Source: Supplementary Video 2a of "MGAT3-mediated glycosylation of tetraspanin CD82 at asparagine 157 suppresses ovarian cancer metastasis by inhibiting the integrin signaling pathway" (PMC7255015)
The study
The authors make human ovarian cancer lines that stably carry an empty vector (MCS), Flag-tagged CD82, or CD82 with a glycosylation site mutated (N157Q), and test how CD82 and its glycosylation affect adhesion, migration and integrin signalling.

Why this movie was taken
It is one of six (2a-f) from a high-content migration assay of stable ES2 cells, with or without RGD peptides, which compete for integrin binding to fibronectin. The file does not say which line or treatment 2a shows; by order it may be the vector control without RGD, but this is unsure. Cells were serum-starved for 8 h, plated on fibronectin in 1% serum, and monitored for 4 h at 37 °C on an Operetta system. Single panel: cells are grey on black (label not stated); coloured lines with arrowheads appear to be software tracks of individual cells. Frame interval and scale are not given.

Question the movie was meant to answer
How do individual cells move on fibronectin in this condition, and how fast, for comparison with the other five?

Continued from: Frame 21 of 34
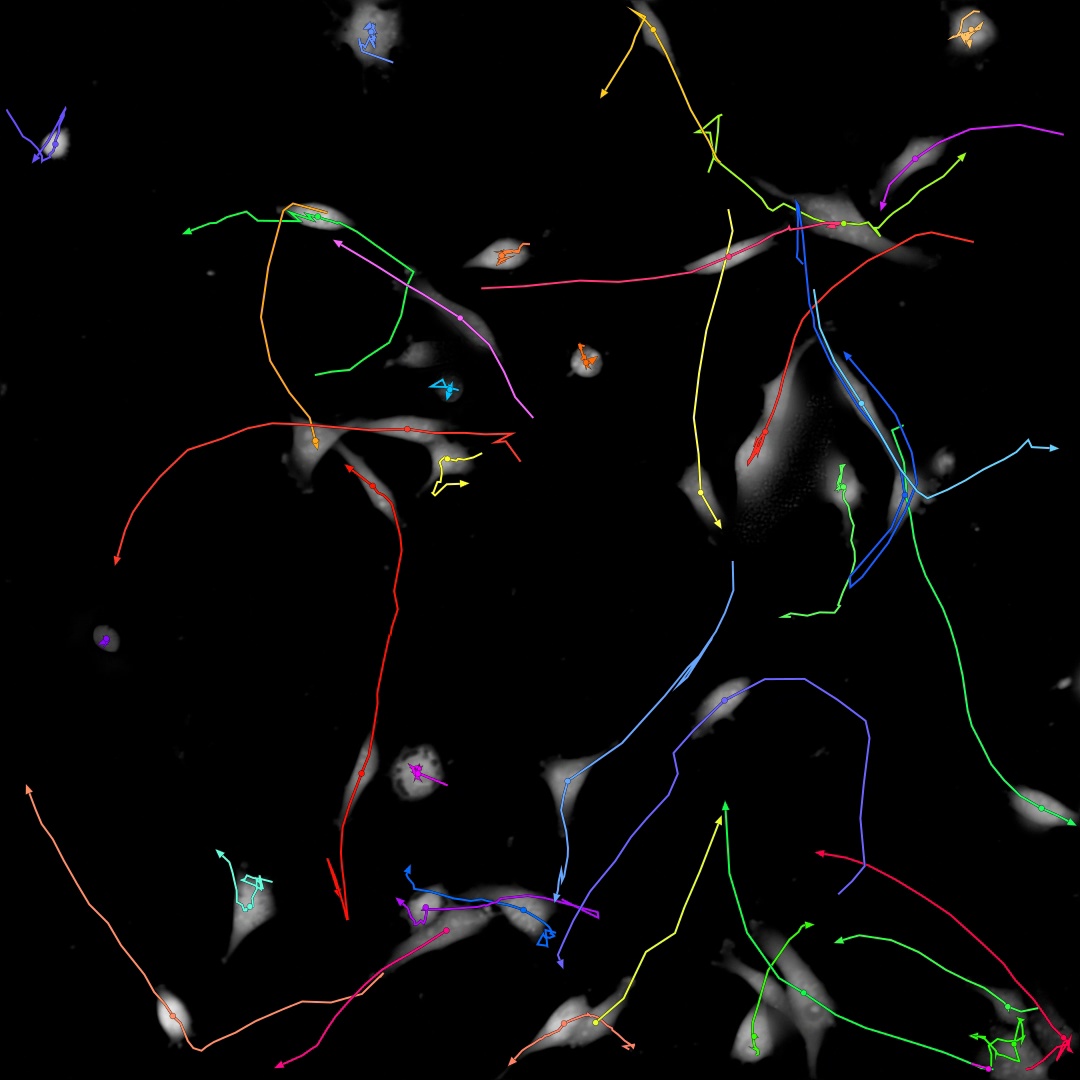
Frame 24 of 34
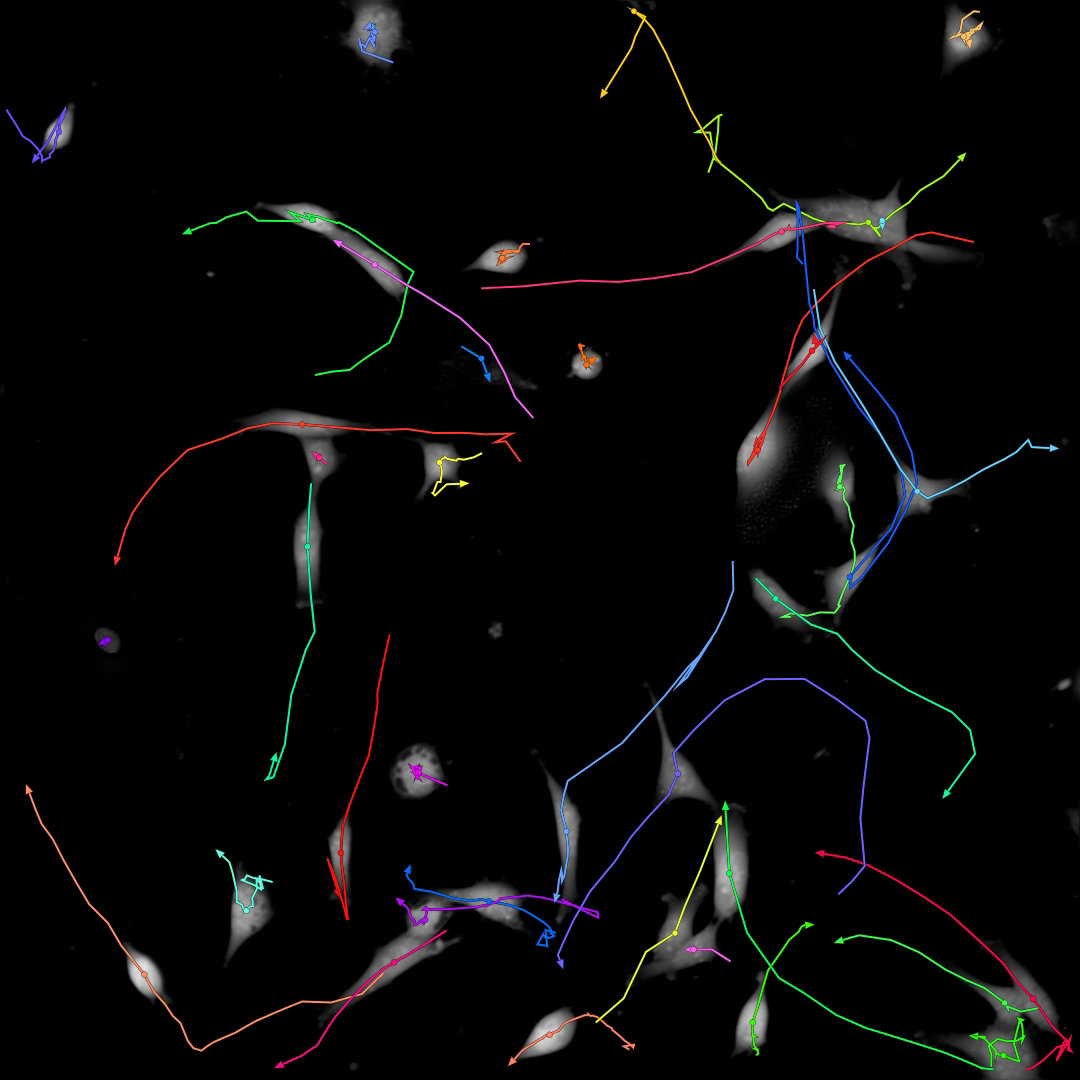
The cells are converting competing fronts into one direction and breaking out of contacts. The broad arc-following cell, stalled where a spindle runs into it, narrows and crawls away from the junction on its free side, while the newcomer probably stays behind, small and cornered; this again fits contact inhibition. The lower-right group also loosens: one member narrows and leaves, while another stays cornered against a new neighbour.

The triangular lower-centre cell becomes a spindle along its new heading. The cell approaching beside it goes from spindle to cornered, then to a broad front with a long, thin tail, so its front advances faster than its rear adhesions release.

The extension at the central right draws out into a spindle linked to the nearly stationary cell by a narrowing neck, so two cells were probably overlapping.

The far upper-left ball elongates and the top-right one gains corners, showing renewed spreading. The outlined central ball is gone, leaving only faint granules where it sat; detachment is likely, but death remains possible. The dim, elongated body passing beside that spot is another cell, which has crawled in from the upper-left arc.

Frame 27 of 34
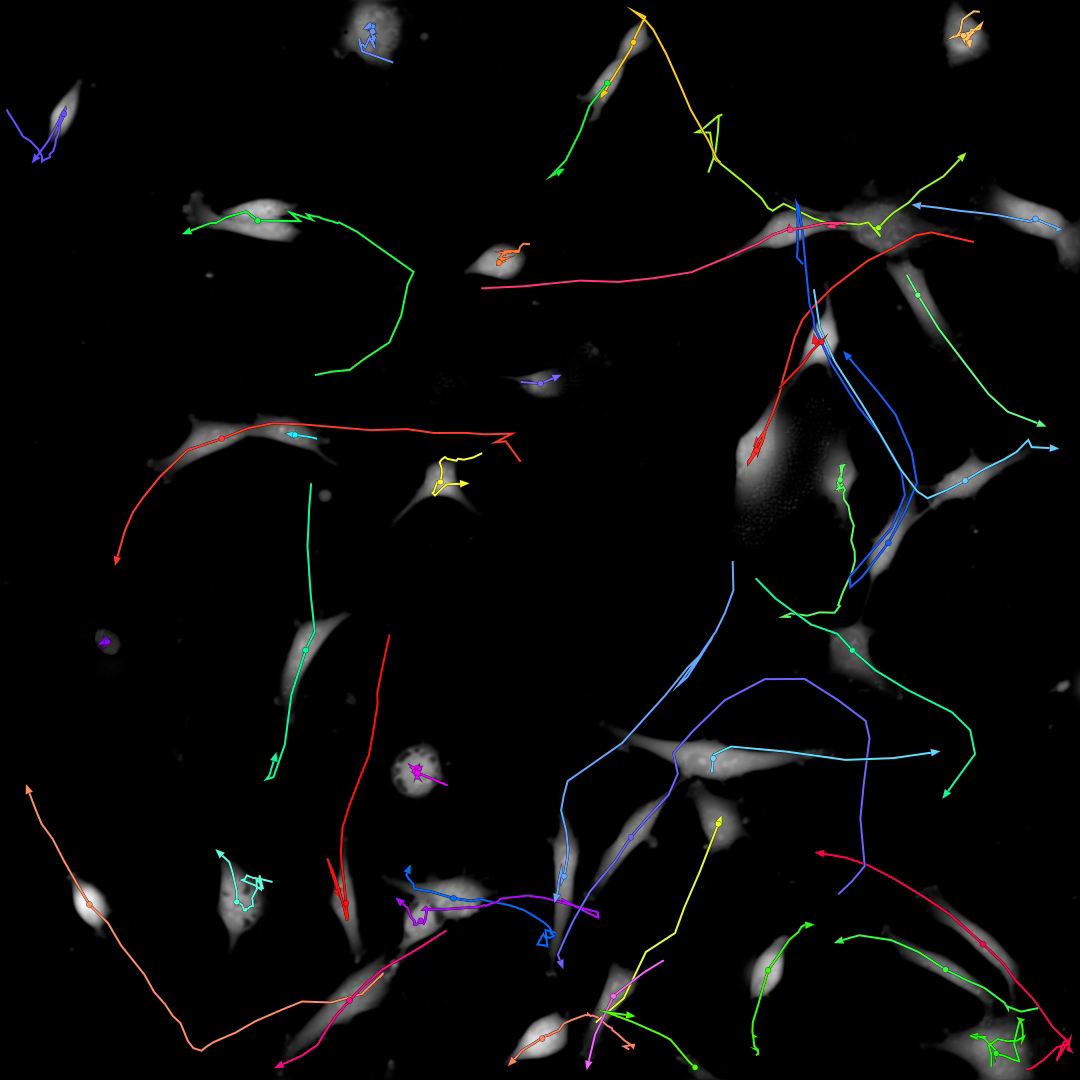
The cells are using contacts to choose new directions. In the lower centre, a climbing spindle meets the long-tailed cell and spreads into several corners, then rebuilds its axis and stretches sideways, while the other cell narrows and crawls the opposite way. Both partners turning away at once strongly supports contact inhibition, probably through local loss of protrusion and adhesion at the touch; in neural crest, focal adhesions disassemble at such contacts (PMC5988567). The turning cell's track ends and a new one starts, so paths split at sharp turns would miss part of its directional change.

Contact does not always repel: the upper-left follower catches the leader and the two overlap, while the small cell left behind near the other arc now trails its partner closely.

The dim spindle that passed the lost central ball keeps crawling and reaches the remaining round cell beside it. That round cell fades stepwise to a faint remnant as the spindle's tip arrives. It may be lifted out of focus by the contact or be detaching, since a weakly attached cell has little grip to resist being pushed.

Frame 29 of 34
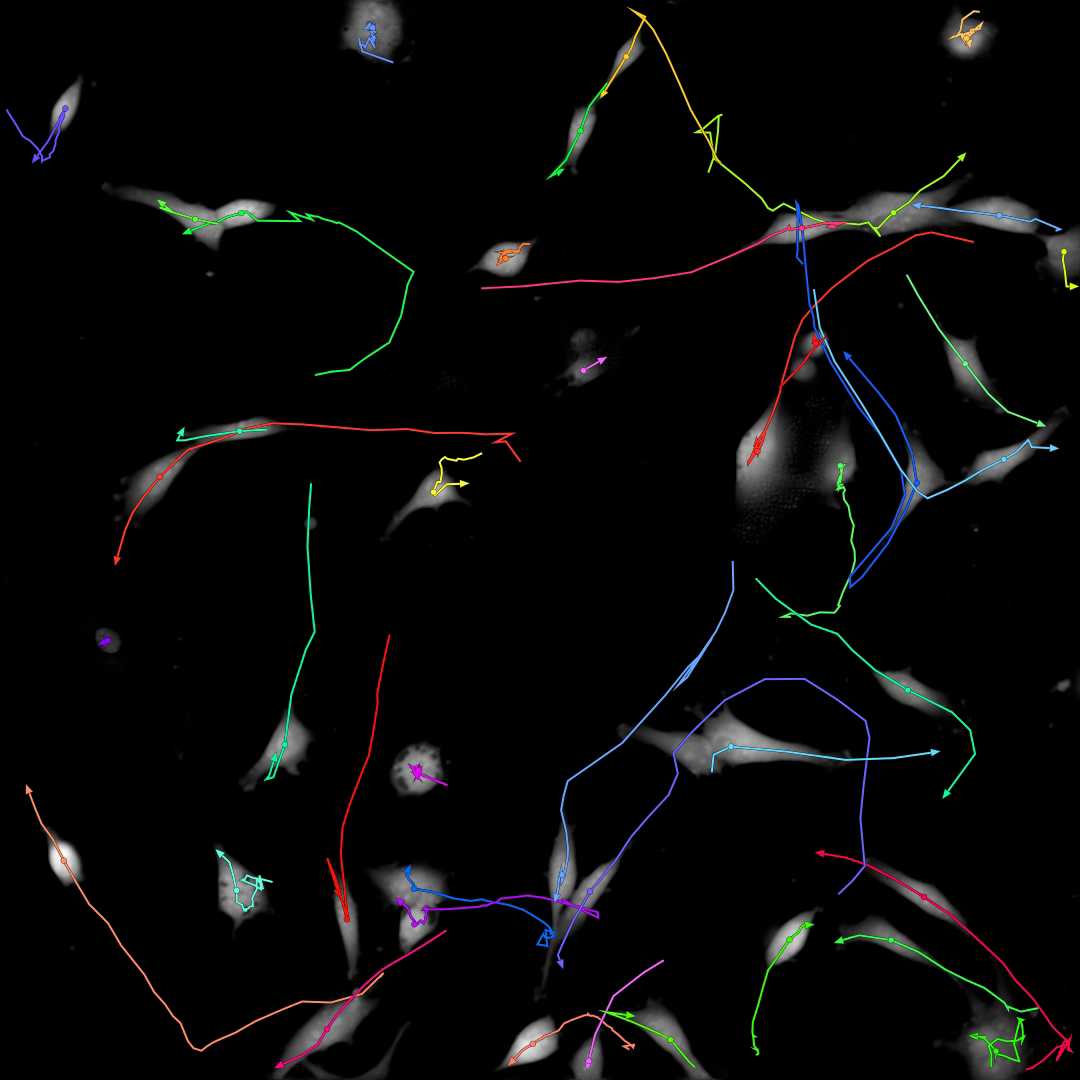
The cells respond to contact in different ways, and one probably divides. The small spindle at the centre right withdraws its ends, becomes a ball, then gives way to two small, touching round bodies. That order fits mitosis and cytokinesis, and matches earlier cells that rounded and then gave two daughters, though no furrow is visible and fragmentation would also give small, dim bodies.

Contact inhibition recurs where a cornered cell and a spindle joined by a thin strand crawl apart: the strand goes, and the cornered cell narrows along its new heading. Elsewhere contact is tolerated. A small cell climbing in the lower centre slides against the sideways-stretched cell and the two overlap without retreating, ending the climber's track. The long-tailed cell's descending partner settles alongside another spindle. On the left arc, the trailing cell slims and follows its leader's direction, so the front-to-rear geometry of touch probably matters.

The round cell that faded when the dim central spindle reached it reappears in the same place, with the spindle sliding past its edge. It had therefore stayed attached and probably only shifted out of focus.

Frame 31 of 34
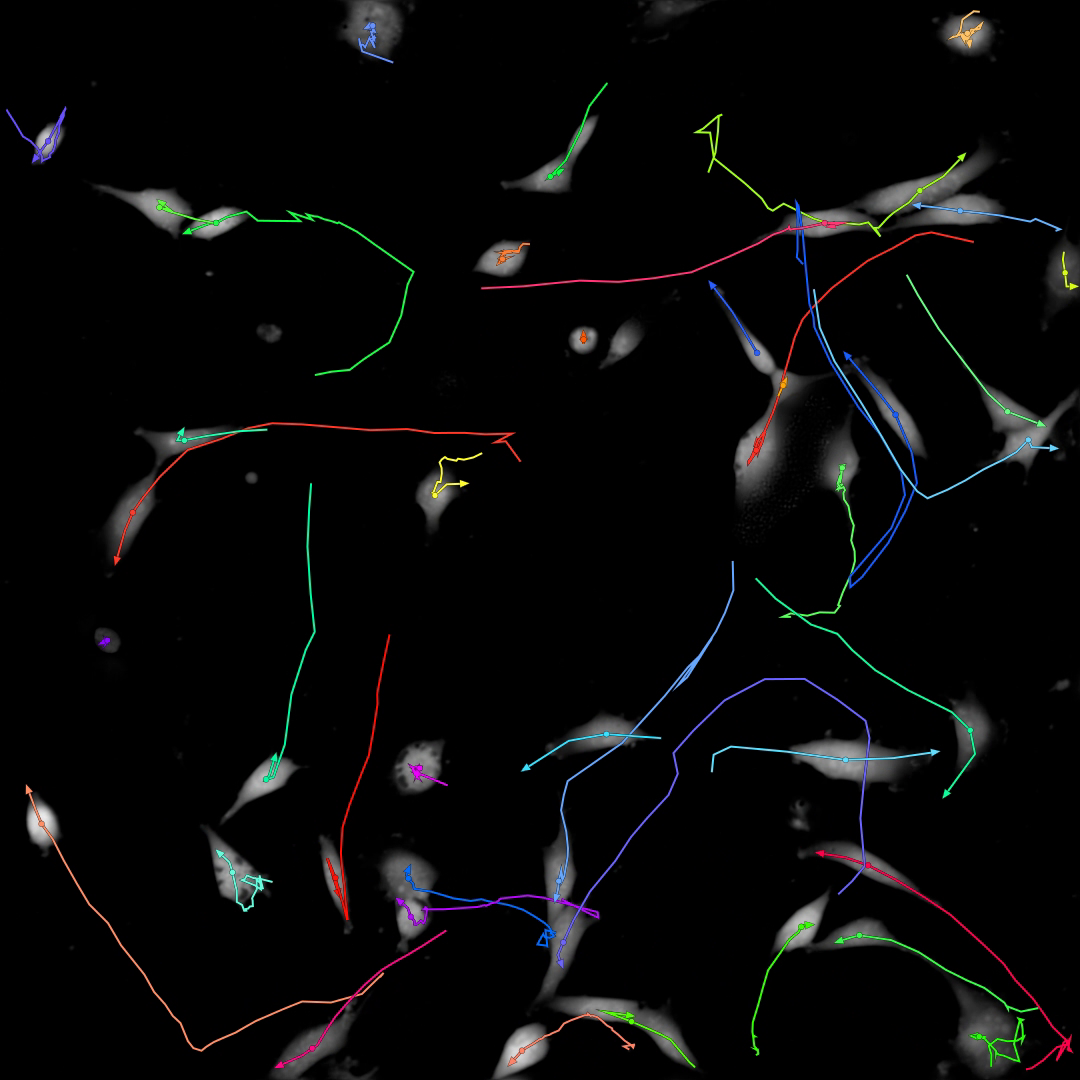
The probable division at the centre right now looks genuine. Its two small round bodies brighten while still touching, then flatten within a frame: one becomes a spindle pointing away, the other a cornered cell with a long side extension. Fragments would not respread like this, so these are probably daughters rebuilding integrin adhesions as their mitotic cortex relaxes.

I said the lower-centre climber and the sideways-stretched cell tolerated contact, but they now crawl apart in opposite directions, briefly joined by a thin strand. Repulsion there was probably delayed rather than absent. At the far right, two converging spindles meet and both become cornered, as if their fronts have stalled. By contrast, the pair near the top merges end to end and one track stops, so overlap still hides individual paths.

The central round cell recovers much of its brightness as the spindle slides past and draws clear of it, which confirms two separate cells there: one crawling, one round and poorly spread. The passing cell neither turns back nor rounds, so contact with an unpolarized neighbour does not stop it.

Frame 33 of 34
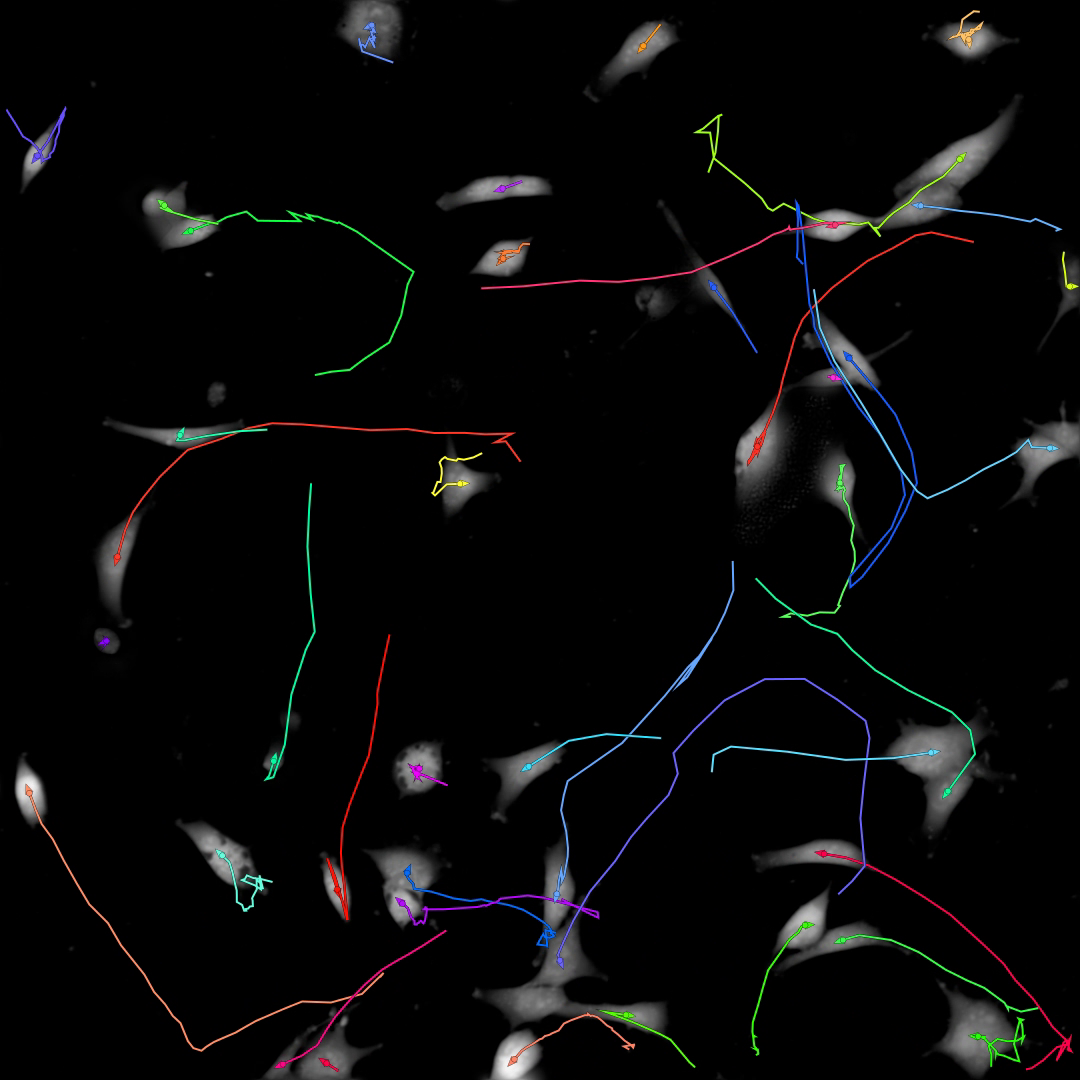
The probable daughters at the centre right are now separating, which strengthens the case for division. They stay briefly linked by a thin strand, then one draws out into a long spindle heading away while its sibling crawls the other way and slides against a passing spindle. The strand could be a late cytokinetic bridge or a retraction fibre.

Contact is still stalling fronts: the sideways-travelling cell at the lower right runs into its turning neighbour and broadens, with new protrusions around the junction, much as the bottom spindle does where another cell meets it. The cell near the top turns without obvious contact, and its track restarts.

A spindle at the lower left rounds into a ball, then gives way to two dim bodies side by side. Earlier dividing cells passed through the same stages and dimmed at the same point, so division is at least as likely as detachment, but nothing respreads before the movie ends.

The central round cell leaves the spot it held and moves about a body length alongside the rear of the dim spindle, leaving small granules behind. It is probably stuck to the spindle and being towed, its own adhesions having given way.

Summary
These ES2 cells crawl by gripping fibronectin, probably through integrins, and pulling against it with actin and myosin. Productive travel needs one dominant front and a rear that releases. Times are frame numbers. The last frame repeats frame 33, so if the movie spans 4 h, each step is about 7.5 min.

At frame 2 the cells are attached, but spreading is uneven. By frame 10 many are polarized spindles, and some compact cells have spread. Between frames 10 and 17, cells turn by becoming cornered and then narrowing along a new axis. From frames 17 to 33, contacts often stall fronts and partners crawl apart, as in contact inhibition of locomotion, although some pairs follow each other or overlap. Rounding has several outcomes: respreading, fading that probably reflects detachment or defocus, and division. Divisions are best supported in the lower cluster (frames 3-8) and left of centre (8-16), where each daughter has about half the mother's signal; the centre right (28-33) and the centre (9-17) are probable. A lower-left cell becomes two-lobed but ends as one. Movement continues to the end.

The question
The movie answers this partly. Migration is mesenchymal-like and very uneven. The median cell moves about a fifth of a body length per frame. Between frames 2 and 21, one right-hand cell travels nearly six body lengths along a smooth path; between frames 21 and 33, the compact lower-edge cell covers about four and a half. Both average roughly a third of a body length per frame. Meanwhile the top-right cell and the round, vacuole-like cell left of centre end within half a body length of where they were at frame 2. If the companion movies share scale and interval, cells here step about half as far as in 2c but over twice as far as in 2b and 2d-f. That suits an untreated, motile condition, but which line it is remains unstated. Absolute speed cannot be given without scale. The field shifts between frames 1 and 2, adding a false first step to early tracks, and tracks break or switch cells at contacts and sharp turns, so path lengths and persistence need checking. Alone, this movie shows no effect of CD82, glycosylation or RGD.

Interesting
1. Contact outcomes vary: repulsion (frame 27), following (left arc, frames 27-29), delayed separation (frames 29-31) and probable towing of a round cell (31-33). Contact geometry or adhesion molecules may decide. I am fairly sure of the variation, not its cause. Test with labelled membranes, controlled collisions on fibronectin lines, and blocking of cadherins or Eph receptors.

2. Turning often passes through a cornered shape, with or without a neighbour (frames 13-24). Competing fronts may reset polarity. I am moderately sure. Test by imaging a Rac activity reporter with paxillin, and by locally activating Rac.

3. The round cell left of centre has small dark, vacuole-like holes within the first few frames; they enlarge by frame 10 and persist to frame 33 while it stays put. The lower-left cell that became two-lobed without dividing gains similar holes after about frame 22. Holes are common in 2b, where cells move slowly, so they may accompany poor traction. This could be macropinocytosis, lysosomal swelling or stress, as cause or result. I am confident of the holes, unsure what they are. Test with fluorescent dextran, LysoTracker and viability dyes, asking across many cells whether vacuolation predicts low motility.

